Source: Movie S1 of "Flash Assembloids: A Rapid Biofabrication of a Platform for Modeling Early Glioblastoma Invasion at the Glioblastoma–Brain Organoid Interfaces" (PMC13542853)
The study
The authors encapsulate human glioblastoma cells (U-87 MG line) at high density in small beads of 5% oxidized alginate ("5OA microgels"), a hydrogel designed to break down on its own in culture. They culture the beads alone or with human dorsal forebrain organoids to build a tumour-brain model.

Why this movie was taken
It is the initial characterisation of the glioblastoma microgel, apparently without an organoid. Cells were suspended in 2% or 4% 5OA (which one is not stated for this movie), dripped into calcium chloride to gel, and kept in serum-containing medium in a well. Single-panel greyscale brightfield, no fluorescent marker, IncuCyte live-cell imager, 4x. The methods state one image every 2 h, but the interval in this file is unsure. Printed clock: 0 h in the first frame, 17 h in the last usable one. Scale bar 1 mm; field 4.34 x 3.25 mm.

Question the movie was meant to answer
How does the arrangement of the glioblastoma cells and their microgel change, if at all, during the first day of culture?

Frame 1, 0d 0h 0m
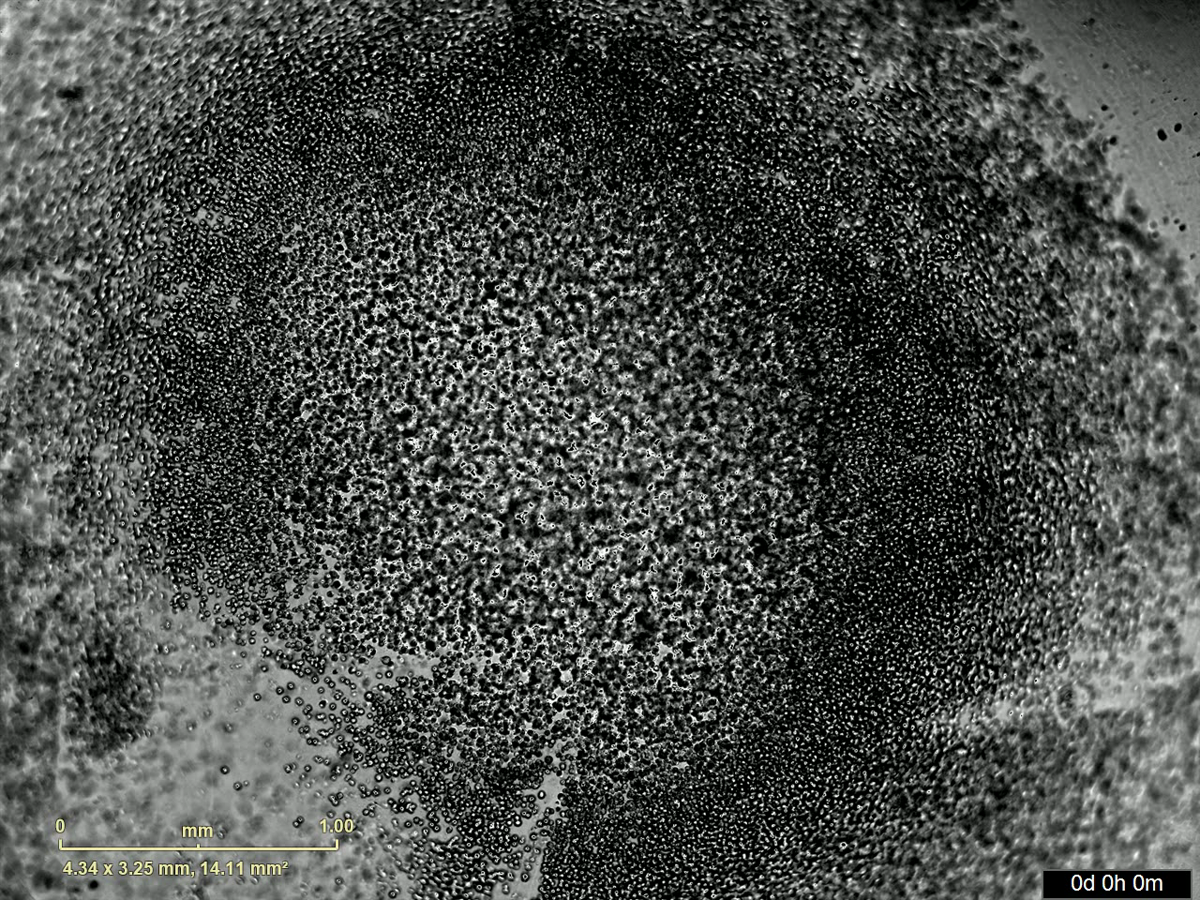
The glioblastoma cells begin the recording as a broad, crowded layer of thousands of mostly separate, rounded U-87 MG cells, extending past the field on most sides, with a margin against cell-poor medium on one. No bead outline is visible and light passes between central cells. In the study's companion movie a similar bead starts opaque and smooth-edged, beside what is probably an organoid, and slumps into a layer like this by about 8 h. So this microgel may already have flattened or broken down, although transparent gel could still hold the cells.

Calcium holds a bead together by bridging alginate chains. Alginate has no native integrin-binding sites, and none of these cells shows an elongated, adherent shape. Oxidation opens some sugar rings, making the chains prone to hydrolysis. Published 5OA beads lost their distinct borders within a day, and in phosphate buffer, though not in calcium chloride, they vanished in that time (PMC12697820).

That sets up the contest the movie probes. A remaining mesh would keep neighbours apart. Once it yields, cells could bind one another through cadherins and integrins and pull together with actomyosin, or attach to the well, helped by serum proteins.

For now there is no compact tumour-like mass. The change in look from centre to surrounding ring probably reflects focal depth across a curved layer or well floor rather than two cell types. A sparsely populated region and a narrow cleft suggest uneven loading or a local break in the gel; in-focus round cells lie loosely there beneath or beside a haze of cells at another height.

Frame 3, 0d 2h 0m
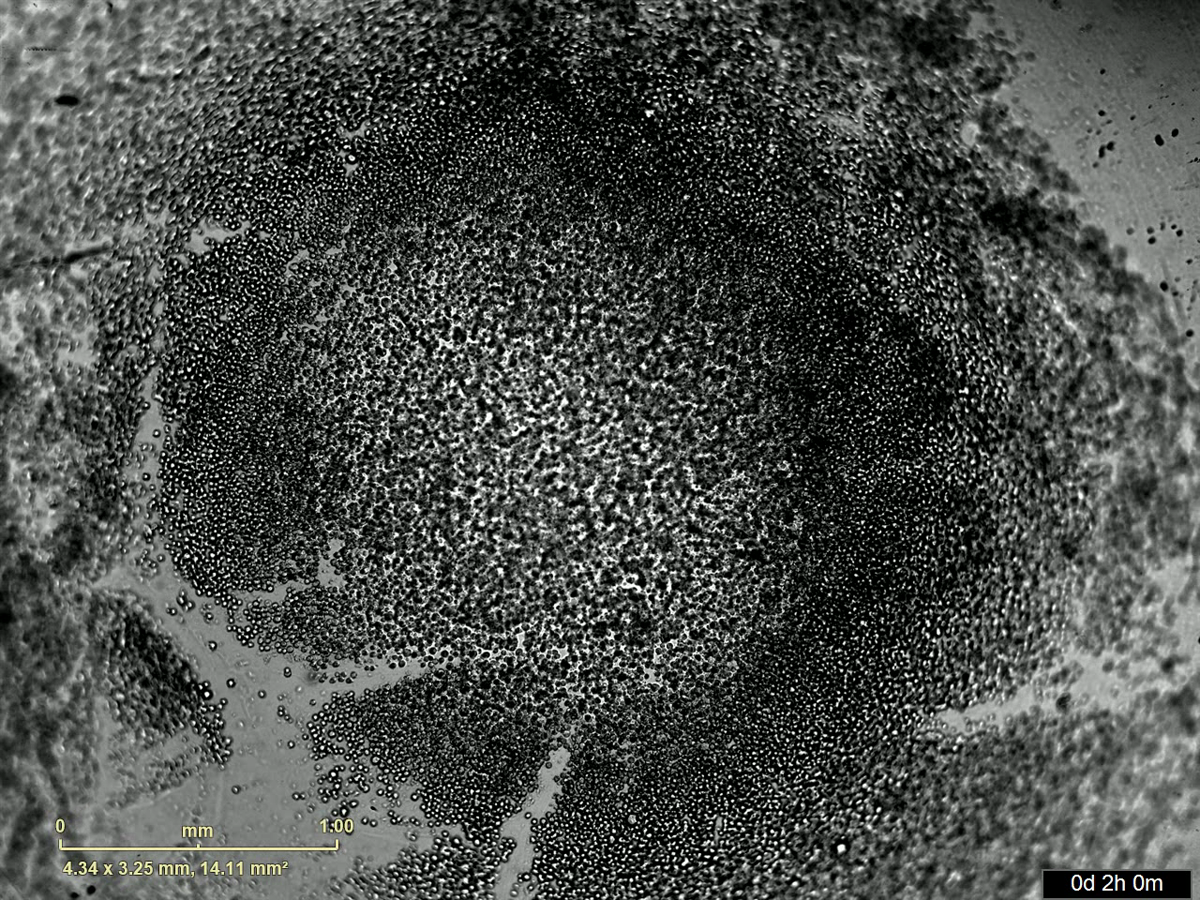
The cell-gel mass rearranges rapidly in its first hour, then almost stops. By 1 h the fine arrangement of interior cells is hardly recognisable, the sparse zone loses its haze of out-of-focus cells, leaving bare gaps with a few round cells, and a blurred clump beside it sharpens after shifting by roughly 150 µm. Between 1 and 2 h, movement that can be followed is only about 5-10 µm. Such a quick start fits cells and gel settling onto the well floor better than adhesion and contraction, although refocusing also changes how cells look.

The mass is also breaking into cohesive blocks. Within that hour a cleft opens along one flank and another widens between the main mass and a lobe below it; by 2 h the flank cleft is longer but narrower, and a new notch cuts into the main mass. Cells along these edges shift together as packed groups, favouring a local break over uneven loading alone.

Probably the weakly crosslinked 5OA is losing calcium to the medium and yielding, so blocks separate as they settle. Neighbouring cells might already be adhering and pulling, but rounded U-87 cells with no visible spreading cannot show this. Sharper cells toward the centre may reflect settling toward the focal plane. No compact spheroid has formed.

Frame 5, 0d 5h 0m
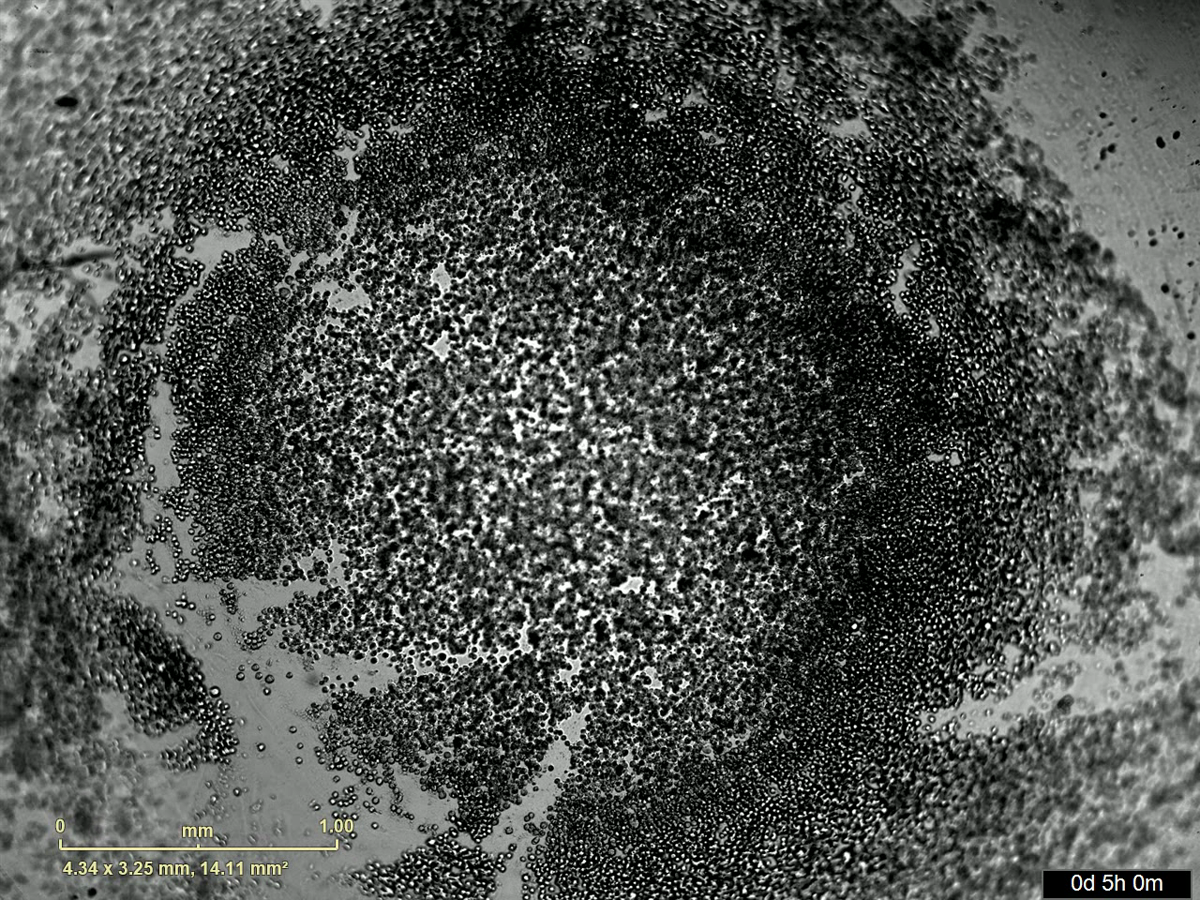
The glioblastoma mass is now loosening from within as well as splitting at its margin. By 4 h small holes have opened in the interior and the surrounding ring, and by 5 h several are larger. The flank cleft widens and extends upward, and the bare space below that block grows as its packed, smooth edge frays into single cells and short clusters. Between the holes, central cells look grouped into irregular chains and clumps, though blur there limits this reading.

Gaps appearing at many separate sites fit a gel weakening throughout better than one local fracture. Freed neighbours may be starting to adhere and draw together, each local contraction leaving a hole, but passive gel breakup could look similar. Background seen through the holes suggests the mass is thin there, more sheet than intact sphere.

The dark-cell central zone spreads outward while its middle blurs, so the mass is probably settling or flattening through focus, or focus is drifting; simple sharpening no longer fits. Cells remain rounded, with no clear spreading.

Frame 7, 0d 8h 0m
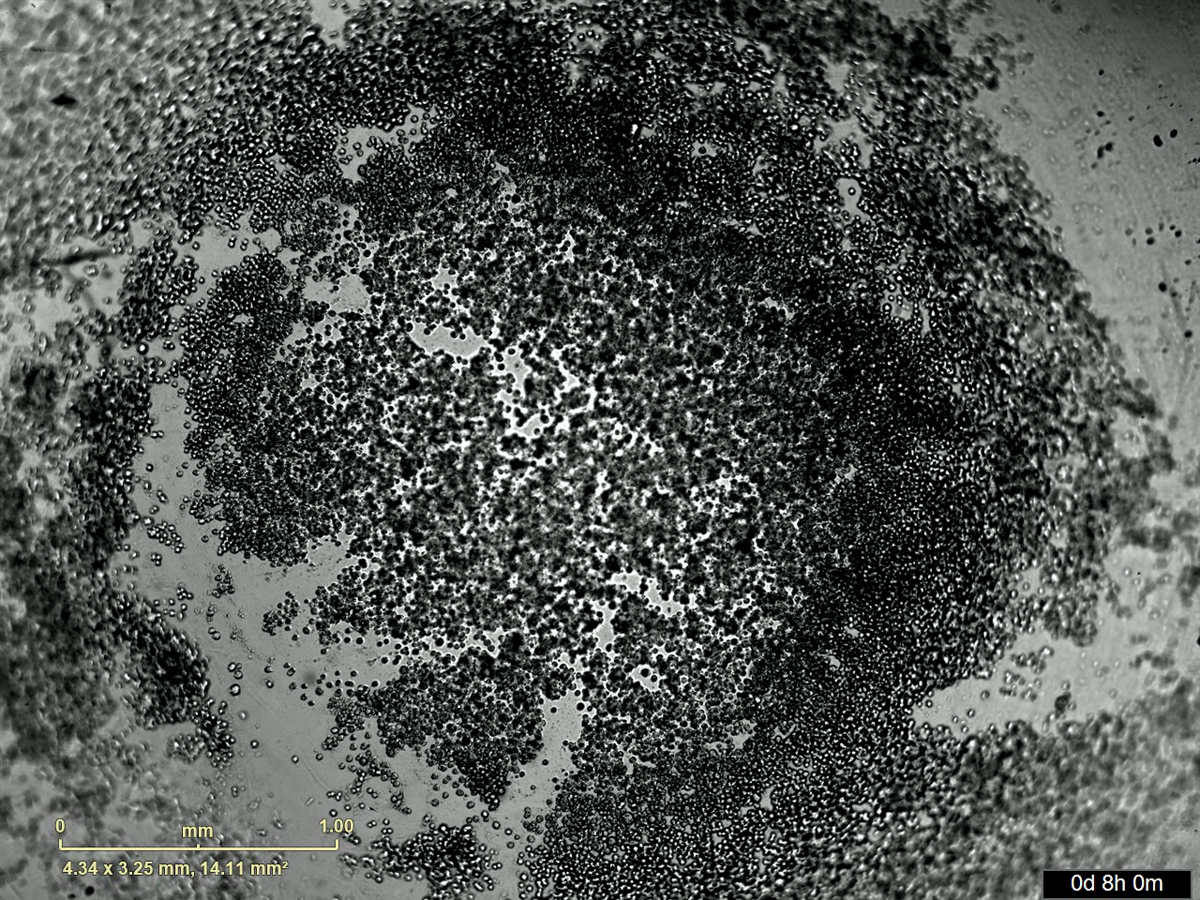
The glioblastoma mass now looks more like a contracting, tearing cell network than a gel simply falling apart. Changes by 6 h are modest; by 8 h, small central holes have enlarged and some joined into irregular gaps bordered by clumps and chains of cells. The block beside the flank cleft draws its edge inward as the cleft broadens into the bare space below, and the opposite outer margin also withdraws by roughly 100 µm or more. Some ring holes shrink or fill while others open nearby, so cells are rearranging, not just separating.

Inward movement from both sides argues against gel swelling or simple flattening as the main driver. Probably, as the alginate yields, cells adhere and pull with actomyosin, and tension ruptures weakly connected sites. Gel shrinkage could also move the margins, and refocusing there makes the distance uncertain. Stragglers left on the bare floor remain round, so attachment to the well is not evident, and no compact spheroid has formed.

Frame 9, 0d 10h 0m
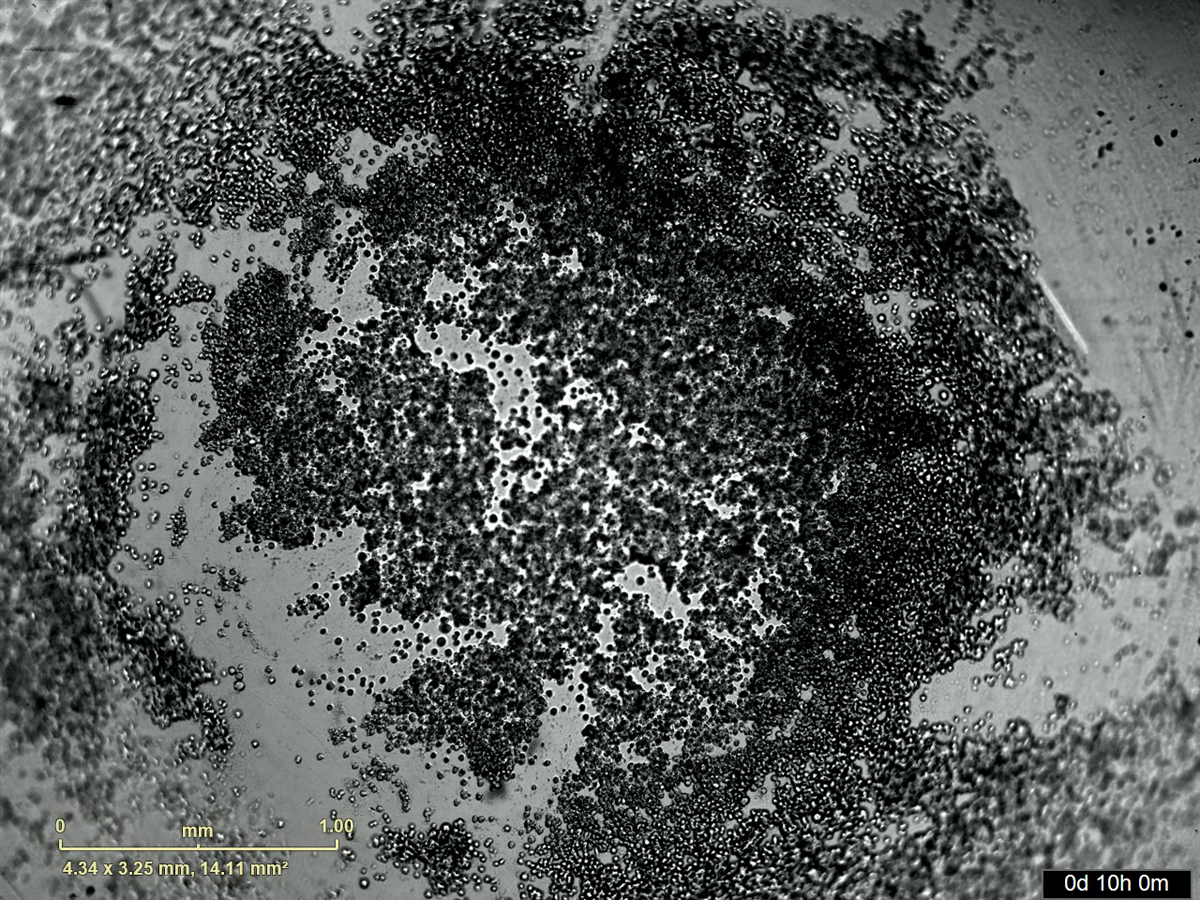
The glioblastoma mass keeps drawing inward while its thin centre tears. Small central gaps merge into one long branching opening, bordered by thickening clumps and strands; the block beside the flank cleft moves further inward, and new gaps weaken its link to the core. The opposite outer margin retreats by roughly 150-200 µm over both hours without an obvious pause, leaving small clumps behind, and a notch deepens at another edge.

The cells left behind are informative. Scattered round cells remain in the new central opening and on the cleared floor while neighbours pull away. An intact gel shrinking as a whole should carry all its cells along, so this favours connected cells gathering while unconnected ones are stranded. Probably many small actomyosin contractions add up across the cell network, moving its edge farther than single-cell crawling would readily explain. Residual gel fragments could still transmit or contribute force. Stranded cells show no clear spreading, so cell-cell cohesion seems to be outpacing attachment to the well. The mass remains an irregular, perforated sheet, not a spheroid.

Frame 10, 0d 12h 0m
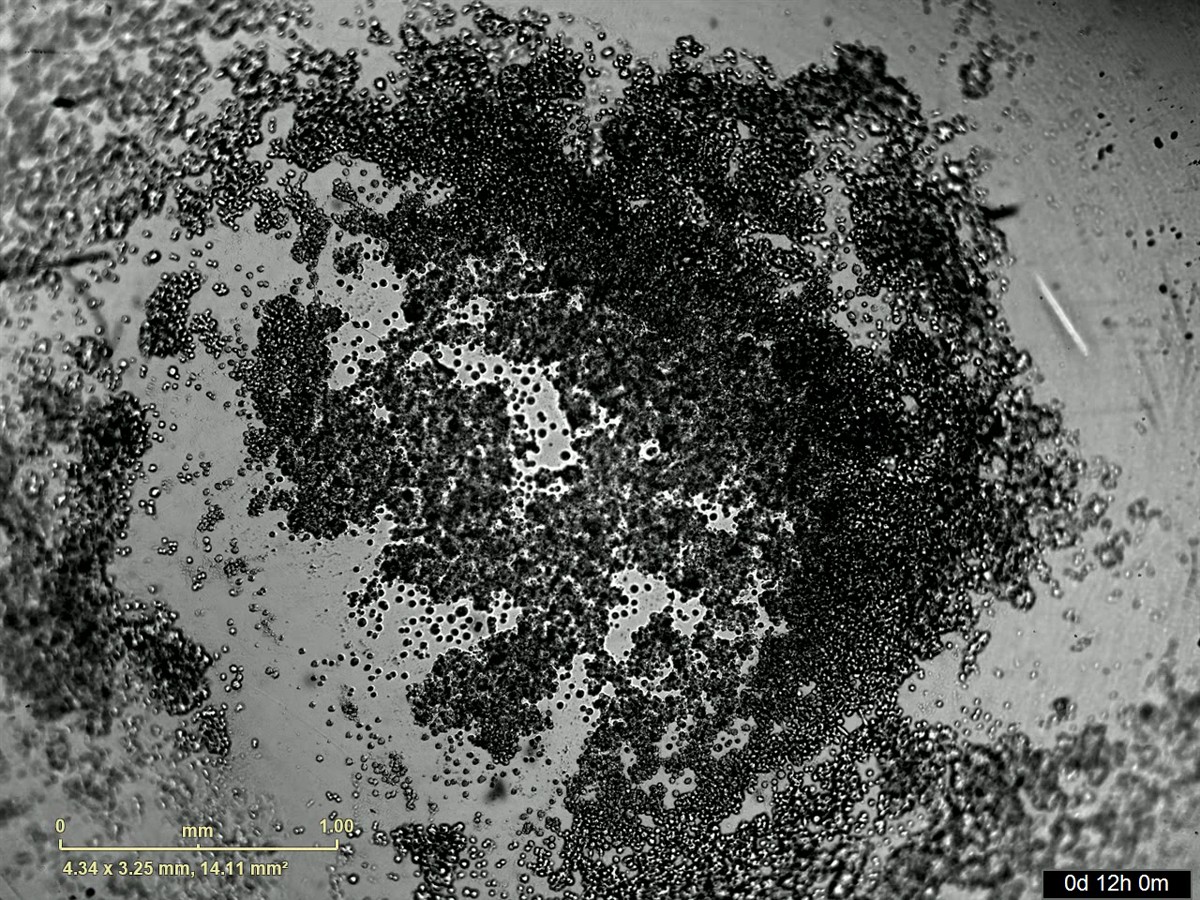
The glioblastoma network is shifting from tearing toward consolidation, and its contraction is speeding up. The block beside the flank cleft moves inward by roughly 150 µm in these two hours, about 75 µm/h, or around twice its pace over the previous two. The upper and outer margins retreat by roughly 100-150 µm, and inward movement now involves much more of the sheet. In the centre, many small gaps close, and the lower arm of the branching opening largely fills while the remainder gathers into one smoother-edged gap. Tension could be rounding that opening while inward-moving neighbours fill the rest.

The acceleration is itself informative. Cells may have strengthened their contacts, or residual gel may now resist them less; the images cannot separate these.

Contraction is also local. Beyond the cleft, a ragged strand condenses into a separate island, and the outer sheets become clumpier instead of following the main mass. Cells probably gather toward whichever neighbours they are still connected to, with cadherin adhesion and actomyosin pull the likely means. A fine thread between blocks could be residual gel or debris. Stragglers remain round on the cleared floor, and the mass is still irregular, without a spheroid's outline.

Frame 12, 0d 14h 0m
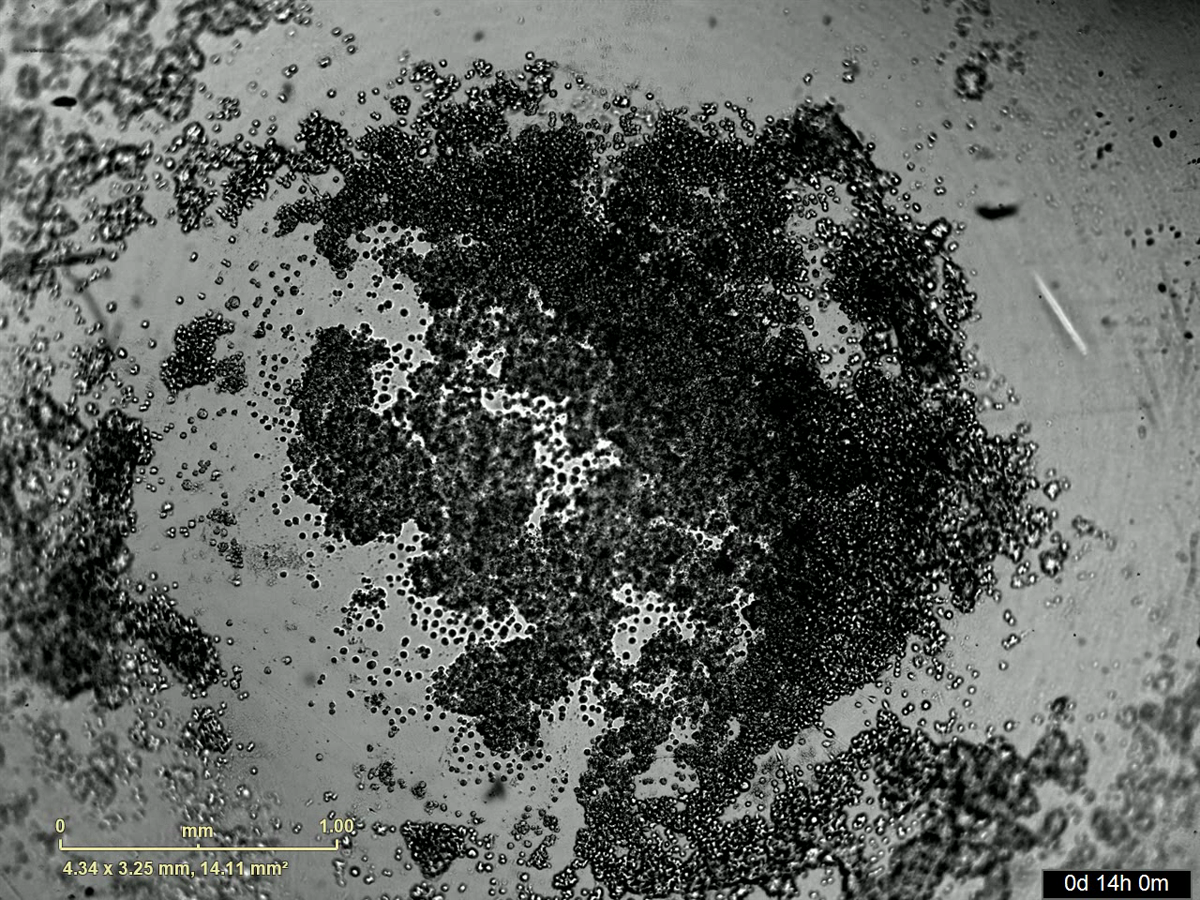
The glioblastoma network keeps contracting and is packing its cells more tightly. Its upper margin withdraws by roughly 200 µm and the outer flank by about 150 µm, while the block beside the cleft moves inward and becomes more compact, with no sign of slowing. In the thin centre, the branching opening narrows and fills with cells, so consolidation now outpaces tearing there. The darker core probably means cells are stacking more deeply.

Tearing continues where links are weak: a strand above the block pulls back into the main mass, and a bare strip widens between the core and lower lobe, whose cells cluster separately.

The island beyond the cleft also moves inward by over 100 µm, though no cell bridge is visible. This qualifies the earlier idea that it was condensing independently: residual transparent gel may still tether it, or fluid movement may carry it. Round stragglers trail behind without clear spreading, so cohesion still prevails over attachment to the well, and no spheroid has formed.

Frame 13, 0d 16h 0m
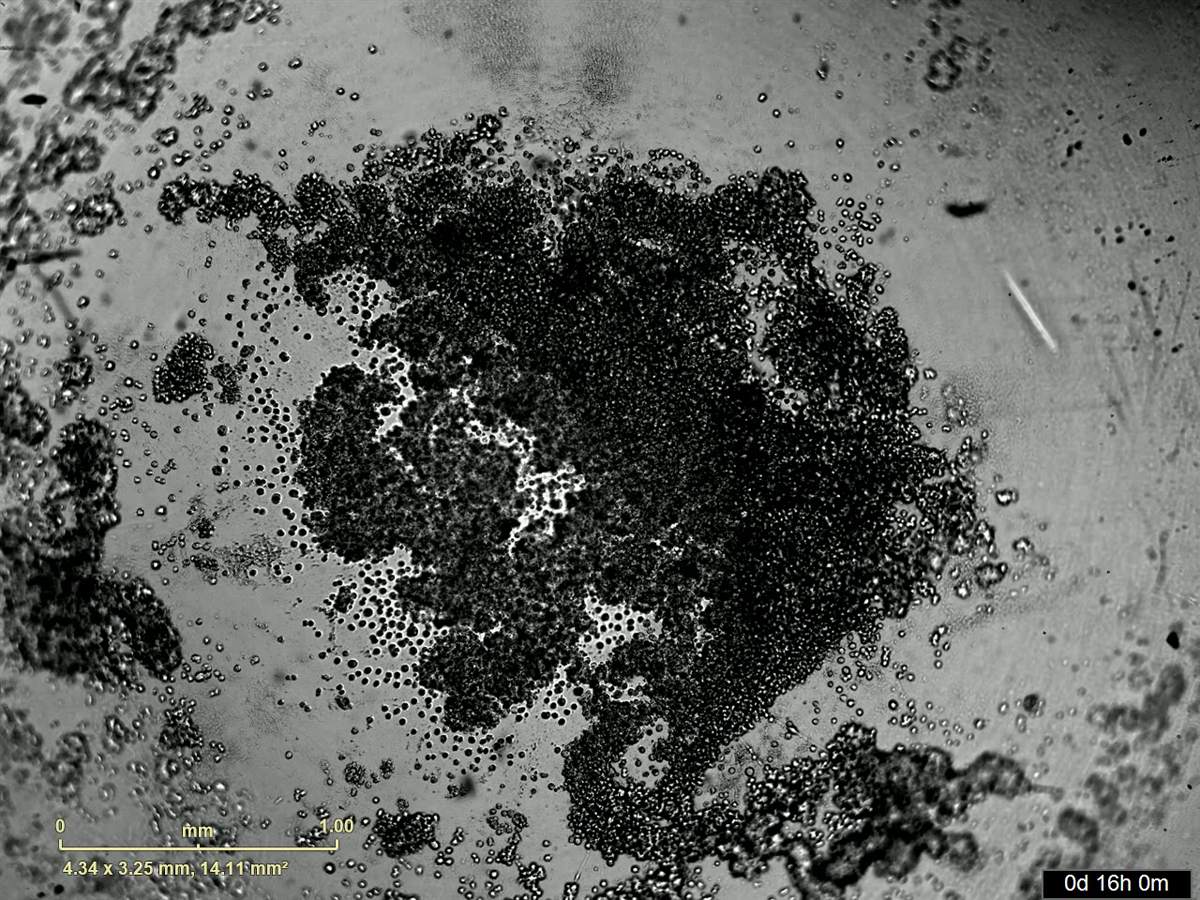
The glioblastoma network is still contracting, and its top edge leads. Plate marks shift by roughly 110 µm in this image, whereas over the preceding hours they stayed within about 15 µm, so only this comparison needs a large correction. Corrected, the upper margin withdraws by about 200 µm, the block beside the flank cleft moves inward about 150 µm, and the outer flank only about 100 µm.

Internal gaps are closing as the edge shortens. The long gap behind the outer flank narrows and the central opening partly fills with round cells, while the mass darkens as cells probably stack more deeply. The lower lobe condenses into a ridge and separates further from the core, so weak links still fail.

The island again moves toward the mass, by about 100 µm, while many single round cells on the cleared floor hardly move. Bulk fluid drift should carry loose cells too, so hidden gel, unseen cell links or the island's own collective movement are more likely, unless the stragglers are stuck down. They trail behind the withdrawn corner without clear spreading.

A granular patch on the floor near the block darkens and spreads, and new ones appear beyond the top edge on floor that was clear at 14 h. Because these arrive after the cells have left, they are not simply an imprint of the departing gel; settling debris or precipitate is possible. The mass is compacting but remains irregular, not a spheroid.

